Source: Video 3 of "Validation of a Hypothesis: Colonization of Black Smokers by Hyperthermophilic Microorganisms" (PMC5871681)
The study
The authors mix growing cultures of two motile hyperthermophilic Archaea, Pyrococcus furiosus and Methanocaldococcus villosus, with finely ground lava or authentic black smoker chimney material, and use light microscopy, high temperature video microscopy and electron microscopy to study how the cells behave towards these solids.

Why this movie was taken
It is one of a set following live cells near small solids. It shows M. villosus with ground, autoclaved black smoker material from the East Pacific Rise, after about 2 h of incubation together. The sample is in a sealed rectangular glass capillary (inner height 100 µm), with the focus near its bottom, and M. villosus was filmed at its growth temperature, 80°C. Unstained, single-panel greyscale light microscopy, with no fluorescent markers; 400-fold magnification, shown as a section of the screen with two-fold secondary magnification. Particles analysed in the study were about 3 to 20 µm. No clock, scale bar or labels are visible in the frames supplied; the frame interval is not stated.

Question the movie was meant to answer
How do individual cells move and behave around a particle of black smoker material over time?

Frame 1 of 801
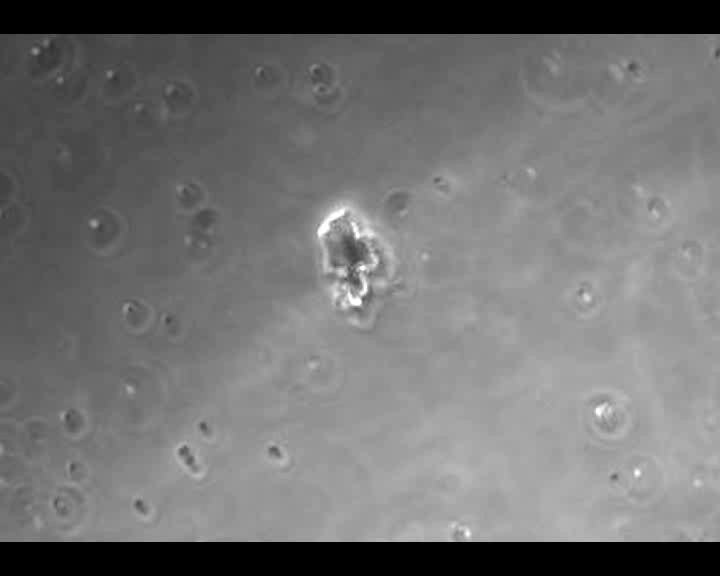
The system is a population of *Methanocaldococcus villosus*, irregular cocci about 1–2 µm across, facing a fragment of the mineral that builds black smoker chimneys. From other work, this methanogen makes methane from H2 and CO2 and carries a tuft-rich coat of more than 50 archaella. These filaments are rotated by an ATP-driven motor at the cell envelope, giving very fast swimming, and they can also stick to surfaces and to other cells. A vent cell swept into cold seawater stops growing, so finding and holding onto warm chimney rock probably matters for survival. The movie asks whether individual cells pass the particle, explore it or settle on it.

At this moment, after about 2 h together, many cells are still dispersed around one jagged particle several cell diameters long. Some cells are sharp and dark near the capillary floor, while ringed, blurred ones lie at other depths, so the population occupies some of the fluid's height. A few paired bodies may be dividing or adhering cells. The particle carries no obvious coat of cells, though its bright, rough edges could hide attached ones, and small mineral grains could pass for cells. One still frame cannot show which cells are swimming, drifting or anchored.

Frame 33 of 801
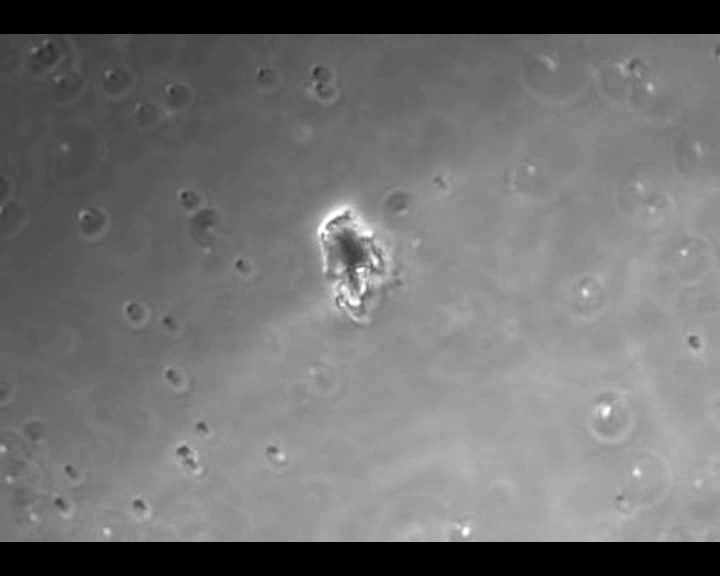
Individual *M. villosus* cells are now moving separately through the fluid, while the population as a whole stays dispersed. Two cells beside the particle show this. One travels a few cell diameters and sharpens from a broad ring into a compact body. The other separates from a blurred group and shifts toward the rock on an irregular path, but does not reach it. A further cell comes into focus on the far side. Nearby cells, including the short row and the pair near the floor, barely change place, so bulk flow is unlikely. Part of the sharpening may be focus drift, as several stationary cells sharpen too.

In other work this species alternates fast swimming with slower zigzag exploration near surfaces. These modest displacements could be the slow mode, driven by archaella, though Brownian motion is not excluded without a frame interval. The still cells are probably attached to the glass. No new attachment to the particle is evident.

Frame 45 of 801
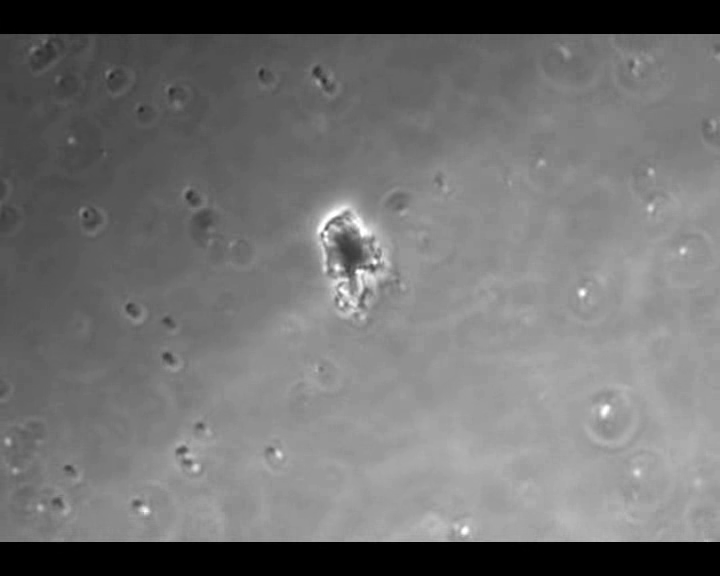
Individual *M. villosus* cells keep moving on separate paths, and none settles on the rock in this interval. The cell near the particle that had come into focus shifts only slightly sideways and blurs into a faint ring, while its neighbours stay sharp. It has therefore probably changed depth, so its earlier move toward the rock did not become a lasting approach. On the far side, a compact cell moves away and leaves the field, and another sharpens as it shifts. A cell on the near side creeps about a diameter toward a neighbour without touching it.

Such differing directions argue further against bulk flow. The steps are small and partly jittery, which fits weak archaella-driven exploration or Brownian motion. The pair above the particle turns from nearly upright to oblique but stays together, as dividing or adhering cells pivoting on a shared tether to the glass might. The rock's lower edge changes in texture, but no arriving cell accounts for it, so slight tilting or focus drift is likelier than attachment.

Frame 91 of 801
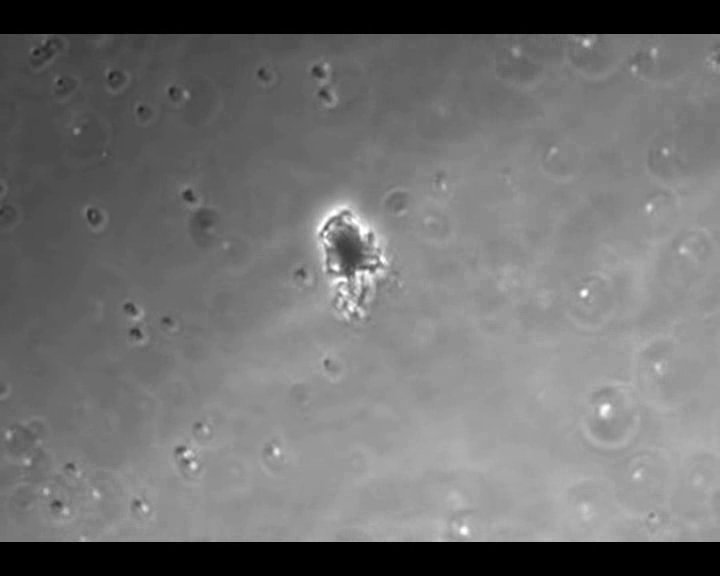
A free *M. villosus* cell now comes close to the black smoker particle and drops toward the capillary floor beside it. It appears at the rock's near flank as a faint ring, then tightens into a dark, compact body about a cell diameter from the edge. Neighbouring cells keep their focus, so this is a real depth change. The cell has not visibly touched the mineral, though its thin archaella would be invisible here.

Another cell creeps until it almost meets a small neighbour, then abruptly crosses to lie just below a different one. This slow-then-fast path fits archaella-driven exploration better than Brownian jitter, though the frame interval is unknown. Cell-to-cell contact seems brief.

In the pair above the rock, one cell holds its place while its partner swings round and a gap opens. That weakens my shared-tether reading: probably only one is firmly anchored, and the other is loosely linked or separating. The rock gains no attached cell that I can see.

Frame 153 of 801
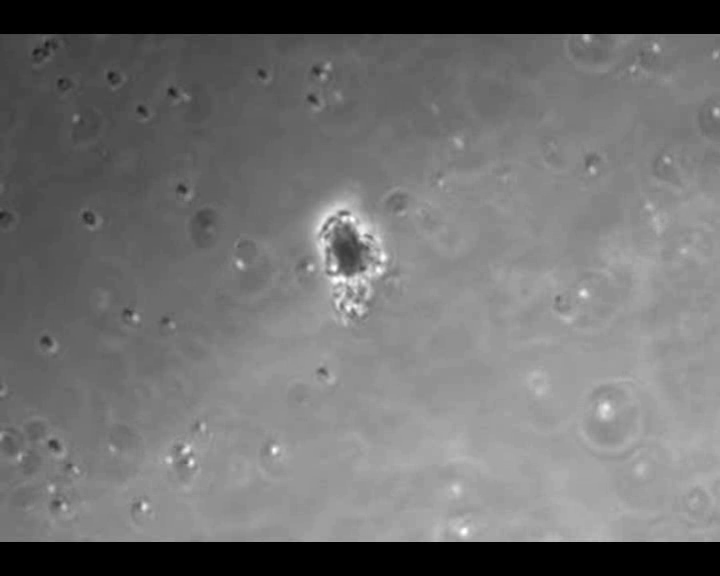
The *M. villosus* cell that dropped beside the rock now stops moving and holds its place. Before about frame 100 it shifts by roughly half a diameter every two frames; afterwards it shifts by about a tenth, almost as still as the cells fixed to the glass. A gap of up to one cell diameter separates it from the mineral, so it is probably held by archaella, to the rock or to the glass beside it. Archaellum filaments are about 10 µm long in general (PMC8821640), ample to bridge that gap, but they are invisible here. Its final blur accompanies a general focus shift and is not release.

Other cells keep moving. One far-side cell sharpens and runs obliquely toward the rock for eight or nine diameters, then slows about five diameters short and widens into a ring as it leaves the focal plane. Bright-centred cells around its route barely shift, so bulk flow did not carry it; swimming by archaella is the likelier drive.

The cell that had stopped below a neighbour leaves it, pauses, then moves on several diameters, so any contact was weak and reversible. Above the rock, the partner swings back below its anchored neighbour, which favours a loose link over the separation I considered.

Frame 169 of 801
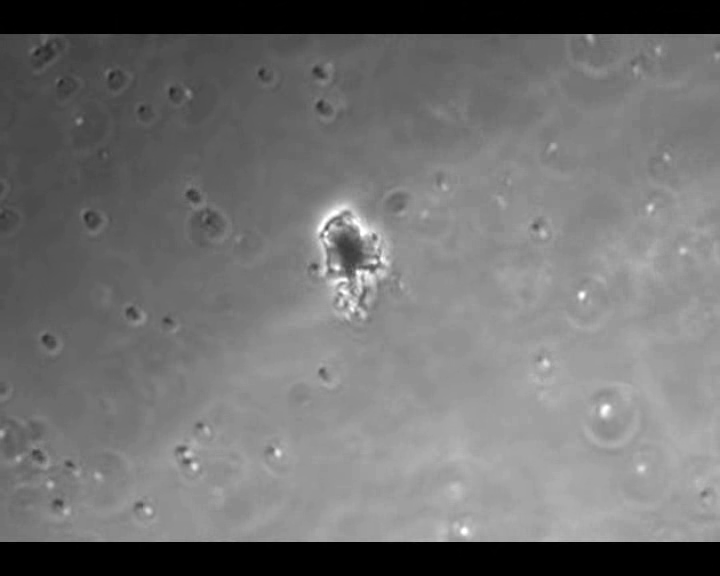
The held cell at the rock's near flank now moves in against the mineral. It shifts by somewhat less than a cell diameter toward the edge from about frame 159, closing the gap it had kept, while cells fixed to the glass do not shift, so a change of focus cannot account for it. A shortening or reorienting archaella link could draw it in, as could its own swimming; the filaments cannot be seen. This is the first likely body contact with the rock.

Free *M. villosus* cells meanwhile move along independent routes. On the far side, one runs obliquely toward the rock for roughly five cell diameters but stops well short. A second far-side cell travels several diameters past the rock, then slows and drifts sideways as it changes depth. On the near side, a third heads away from the rock and ends over a stationary, blurred body, probably passing at another depth.

These opposed, sustained paths past fixed neighbours fit archaella-driven swimming better than flow or Brownian drift. They look like exploration, with no visible homing on the mineral.

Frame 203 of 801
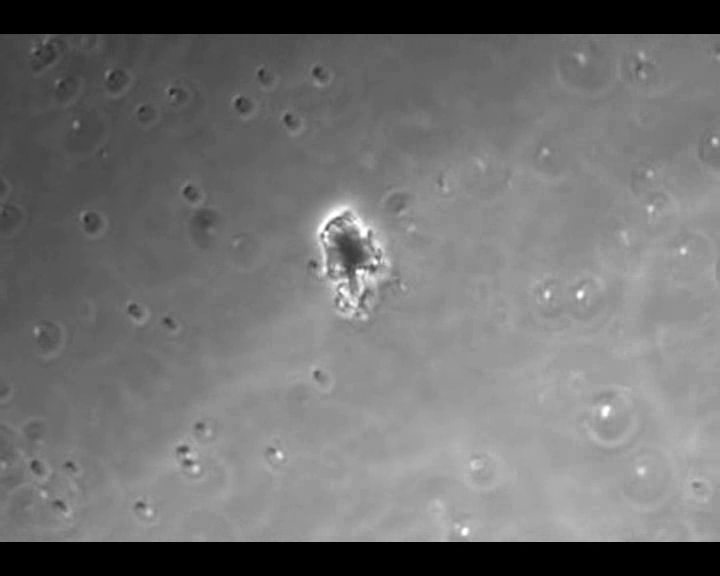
The cell at the rock's near flank stays in contact or almost in contact with the mineral. It swings out slightly, by less than a diameter, then settles back tight against the edge by the end of the interval. Out-and-back motion of this size suits a short, flexible archaella link, though the link itself is invisible.

Free *M. villosus* cells explore with turns, pauses and depth changes, and none of them settles on the rock. On the far side, the cell that had run toward the rock curves past it, pauses, then turns sharply back and halts about two cell diameters from a stationary neighbour. It stays there without visible contact; attraction or an invisible archaella link is only a guess. A second far-side cell runs several diameters, sharpening as it crosses the focal plane, then blurs again.

On the near side, the cell that had been over the blurred body re-emerges, hesitates, and moves toward the pair above the rock. The blurred body stays behind, supporting my reading of a pass at another depth. In that pair, the free partner creeps steadily away while its neighbour stays fixed. This revises the loose-link reading toward separation, though a long filament could still join them.

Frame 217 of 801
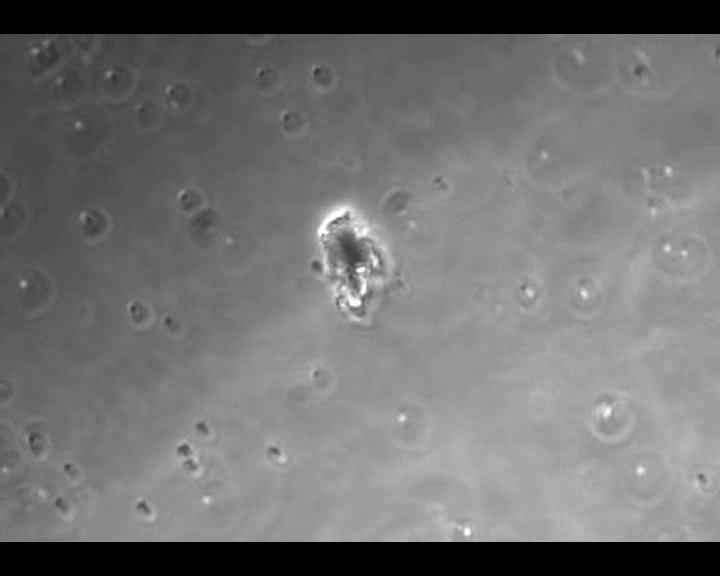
Free *M. villosus* cells keep exploring, and an encounter with another cell does not necessarily hold them. Above the rock, one free cell closes on a fixed neighbour, overlaps it briefly, then emerges on its other side and goes out of view near the edge of the field. The neighbour barely moves, so the two either passed at different depths or touched too weakly to stick.

On the far side, a cell runs obliquely toward the rock for about five cell diameters, then slows several diameters short. The one that had halted beside a stationary neighbour wanders slightly, then edges away. This weakens my guess of attraction or an archaella link. On the near side, another cell curves away from the rock.

These changes of direction and speed suggest archaella-driven search without clear homing. The flank cell stays put, consistent with tethering. The rock's lower part changes in texture as many nearby cells lose focus, so refocusing or tilting is likelier than settlement.

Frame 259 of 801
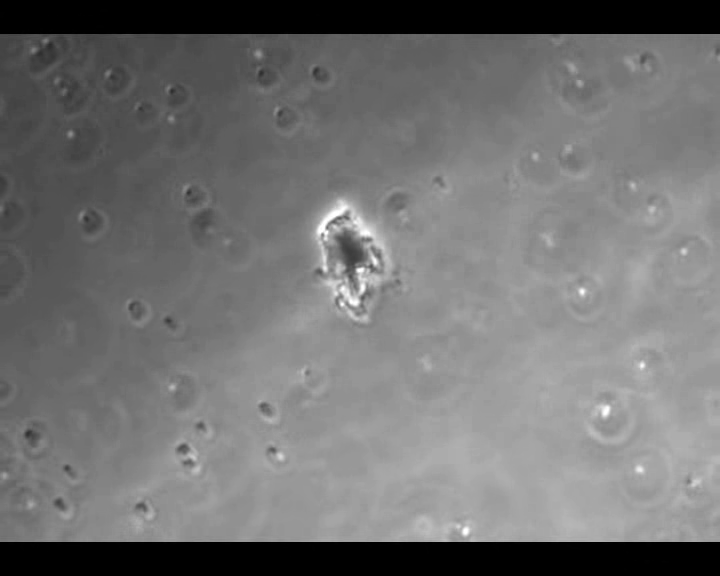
The flank cell remains attached to the rock but shifts its hold. It sits almost motionless against the mineral, then at about frame 249 slips abruptly along the edge by roughly half a diameter and is still again at once. Neighbours and the rock's upper part do not jump with it, so this is a real movement, perhaps one contact or filament giving way while others hold.

Free *M. villosus* cells visit the capillary floor and leave it again. On the far side of the rock, one sharpens into a compact dark body, hovers for a while, then moves off into an ever wider ring as its neighbour stays in focus. This looks like a touch-and-go visit: a brief contact or near-contact, then a return to open fluid.

A second cell comes into focus below the rock and travels about eight to nine cell diameters toward the near side, with short hesitations, passing the mineral without turning to it. Such sustained travel near the floor fits archaella-driven exploration well and Brownian motion poorly. A third cell drifts obliquely toward the rock but stays blurred, several diameters short and at another depth.

Many neighbours hold their places throughout, consistent with anchoring to the glass.

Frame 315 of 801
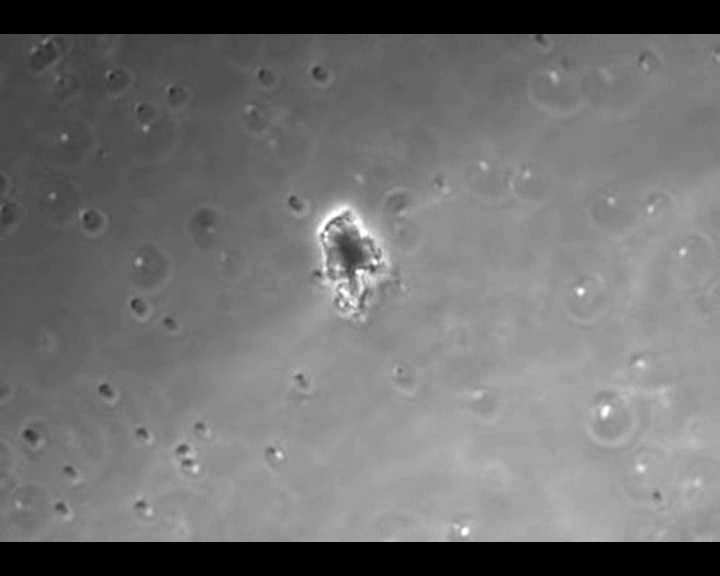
A free *M. villosus* cell makes the most direct approach to the rock so far. It travels steadily from above, past fixed neighbours, for about eight cell diameters. It then slows beside the rock's upper near flank, staying compact and turning back slightly one or two diameters from the edge. The turn could be ordinary exploration near the floor, or an early tug from invisible archaella. Contact is not visible, and one approach does not show homing.

Below the rock, two cells pass in opposite directions. One enters from the far side, sharpens and slows, while the other widens into a ring and drifts outward. They do not stick together, and neither turns to the mineral.

On the near side, a compact cell leaves its stationary blurred neighbour and becomes a bright-centred ring, another departure from the floor. The flank cell stays fixed against the mineral, moving only about a tenth of a diameter between frames while free cells pass, as an attached cell would. The rock's lower tip again changes texture without a visible arrival.

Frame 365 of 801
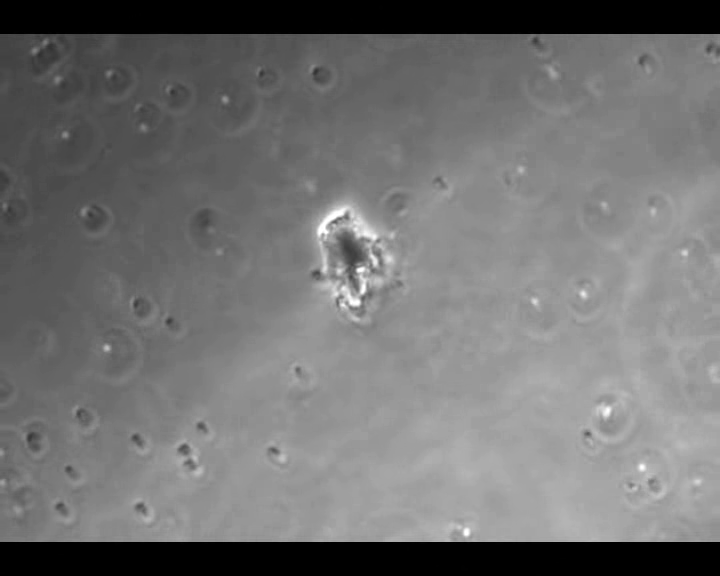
The free *M. villosus* cells make visits that do not last, to the mineral and to each other. The cell that had made the most direct approach to the rock now backs away, widening into a ring and disappearing from focus, so the early tug I suggested either never happened or did not hold. On the far side another cell, probably the one last seen below the rock, arcs past its flank without stopping and travels away to near a stationary cell.

On the near side, a compact cell runs to a fixed neighbour, lies against it briefly, then turns back and leaves. At the far side, a newcomer slips past a settled cell and ends just beyond it, almost touching. Staying in focus near the floor, these cells may make real contact, but archaella bonds, if any form, are probably weak at first.

The flank cell remains fixed at the mineral's edge while visitors come and go. It is the same cell that swam in and stopped there earlier, so it is not a projection of the mineral, and its long hold contrasts with these brief visits.

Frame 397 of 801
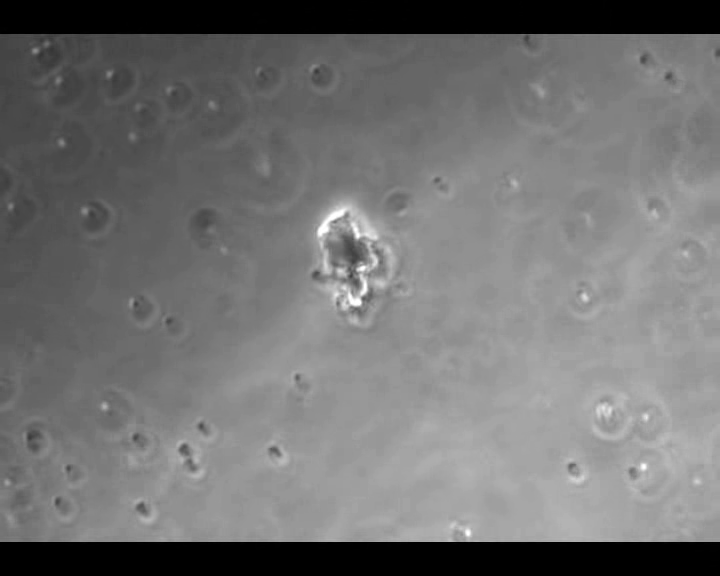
Free *M. villosus* cells now spend much of their movement close to other cells, while none newly joins the rock. On the far side, one compact cell slips beneath the edge of the large, stationary bright-centred body and rounds it, ending on its opposite flank as a bright-centred ring. A second cell leaves its neighbour, approaches the same body and then veers off to finish compact several diameters away. The two come so close there that their identities could be swapped. The neighbour left behind creeps around a bright-centred cell from one side to the other, staying within about a diameter, which hints at loose archaella tethering.

On the near side, a compact cell crosses a few diameters to a fixed neighbour and ends overlapping it. Contact or a pass at another depth would look the same.

These slow, curved paths fit exploration along surfaces, including other cells. The flank cell is now at its stillest, pressed to the mineral and scarcely moving more than cells fixed to the glass, while the rock's texture shifts without a visible arrival.

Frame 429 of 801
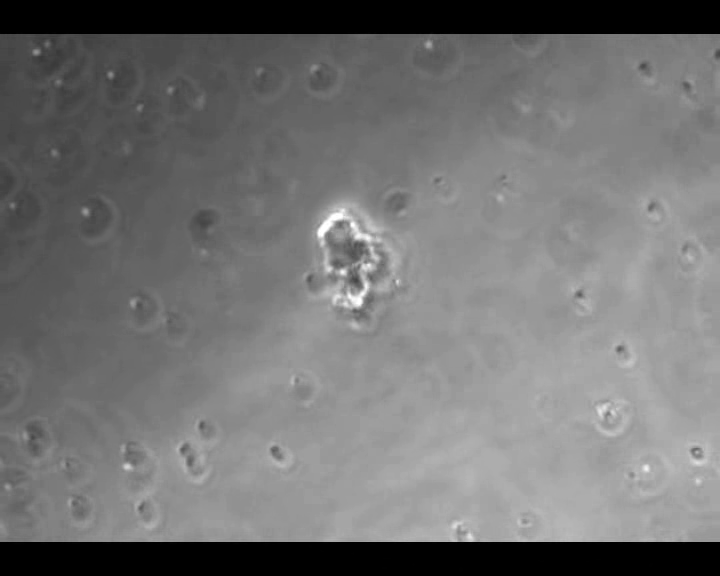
The attached cell at the rock's near flank begins to loosen. The dark body lies still against the mineral until about frame 409, then swings outward by about a third of a diameter in one step, rounds up and stays there without departing. This begins before the late general focus shift and cells fixed to the glass do not follow, so part of its hold has probably given way, leaving it on a flexible link. Archaella are a plausible tether, but they cannot be seen here.

Free *M. villosus* cells again make reversible visits. On the far side, the bright-centred cell beside the large stationary body leaves it, travels about four diameters and sharpens into a compact cell, so their closeness was not lasting adhesion. A compact neighbour below heads out of the field. Farther up, one cell of a pair first closes on its partner, then moves away.

On the near side, a ringed cell slides over a compact neighbour, which creeps about a diameter itself. They may be touching or overlapping at different depths. None of these cells turns to settle on the rock.

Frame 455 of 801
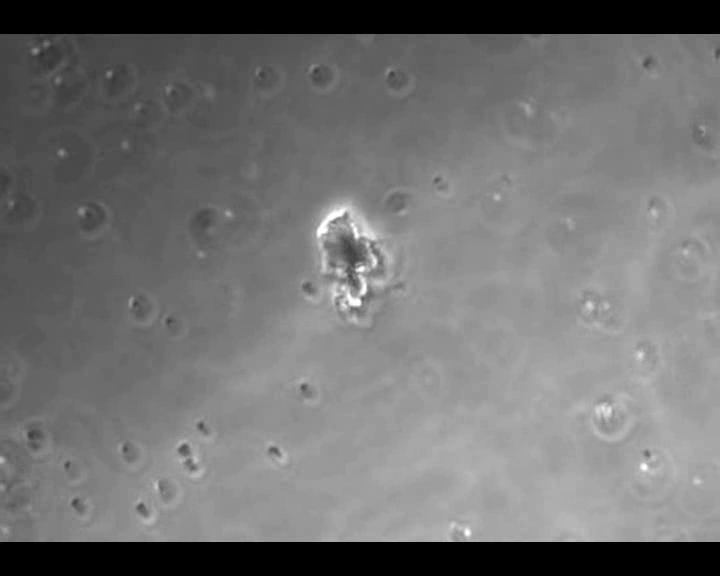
Free *M. villosus* cells keep travelling between settled cells, and again none comes to the rock. On the far side, one cell moves in to the large stationary body, pauses beside it, then slides past and ends several diameters beyond. This repeats the earlier brief visits there. A second cell closes steadily on a neighbour until the two lie side by side, nearly touching; this may be loose archaella contact or simply the latest point of an encounter.

On the near side, a bright-centred cell leaves one settled cell and arrives beside the next, another short hop between neighbours. Above the rock, a broad ring drifts a few diameters and tightens into a compact body, probably a cell dropping toward the floor, since it sharpens before the late focus shift.

The flank cell now stands clear of the mineral by a narrow gap yet does not drift off, which supports a flexible tether over direct body contact. The late change in the rock's texture accompanies that focus shift.

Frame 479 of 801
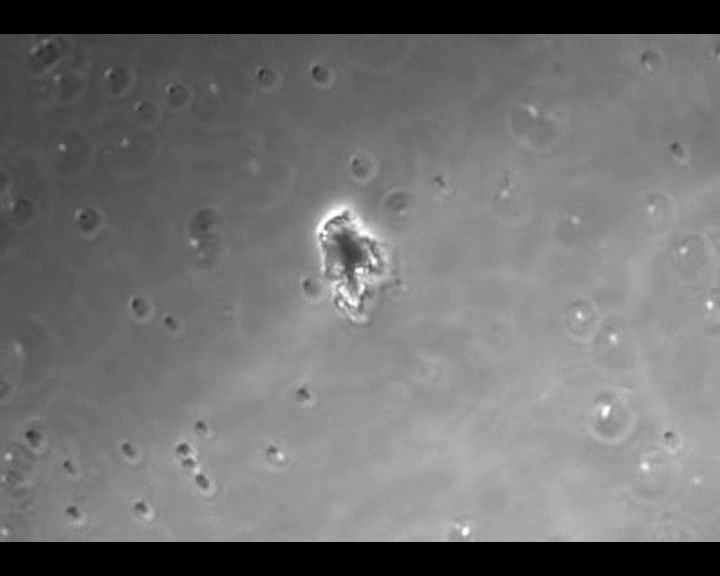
A cell at the rock's near flank is probably held by a flexible link. The dark body swings outward until the gap approaches a cell diameter, then returns close to the mineral instead of drifting off. This out-and-back motion is the best support yet for tethering, plausibly by archaella, though a free cell lingering there is still possible.

Meanwhile another *M. villosus* cell approaches the rock from above. It travels steadily for about four to five diameters, blurs as it changes depth, and partly sharpens about two diameters short of the mineral. The path suggests archaella-driven swimming, but contact is not visible.

Cell-to-cell encounters vary. On the far side, the two nearly touching cells part by about two diameters, so that closeness did not hold, and a third heads out of the field. On the near side, the hopping bright-centred cell leaves its neighbour, sharpens and ends lined up against a stationary pair. This may be the start of adhesion or just another pause.

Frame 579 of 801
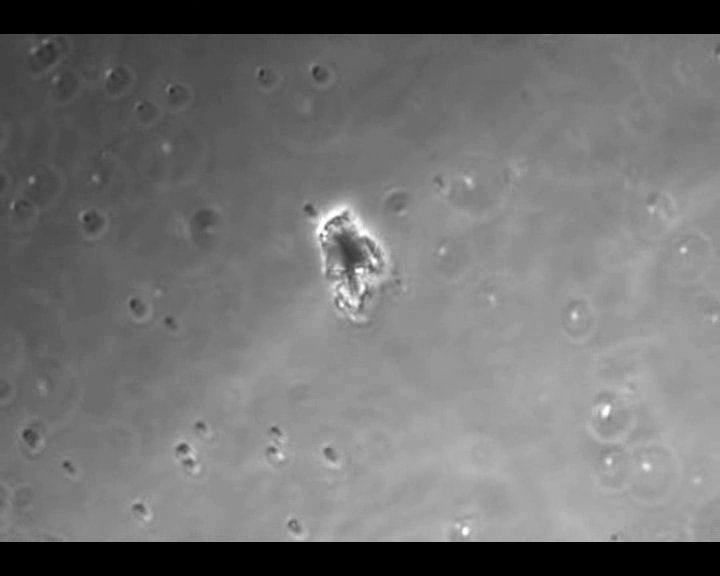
The rock loses its attached cell and gains a visitor. The flank cell swings out once more just after the interval begins, blurs into a ring and moves several diameters away within about 20 frames. It had held to the mineral for more than 300 frames and then loosened in stages, so this looks like reversible adhesion ending in detachment, though whether the motor, a broken filament or passing fluid freed it cannot be seen.

The *M. villosus* cell that approached from above reaches the mineral's tip as the flank cell departs, sharpens, and then roams around the upper near corner, at first up to about two diameters off and later within about one. It never becomes still as the flank cell did, so this is probing or a loose tether rather than firm attachment.

From about frame 500 most free cells on both sides of the rock drift together, obliquely toward the near side and away from the rock's tip. A gentle current, perhaps thermal, has begun; no such steady drift accompanied the earlier opposed paths. The visitor keeps its place beside the rock meanwhile.

On the near side, the cell lined up with the stationary pair departs for about six diameters, so adhesion did not hold. Another creeps up beside a different fixed neighbour.

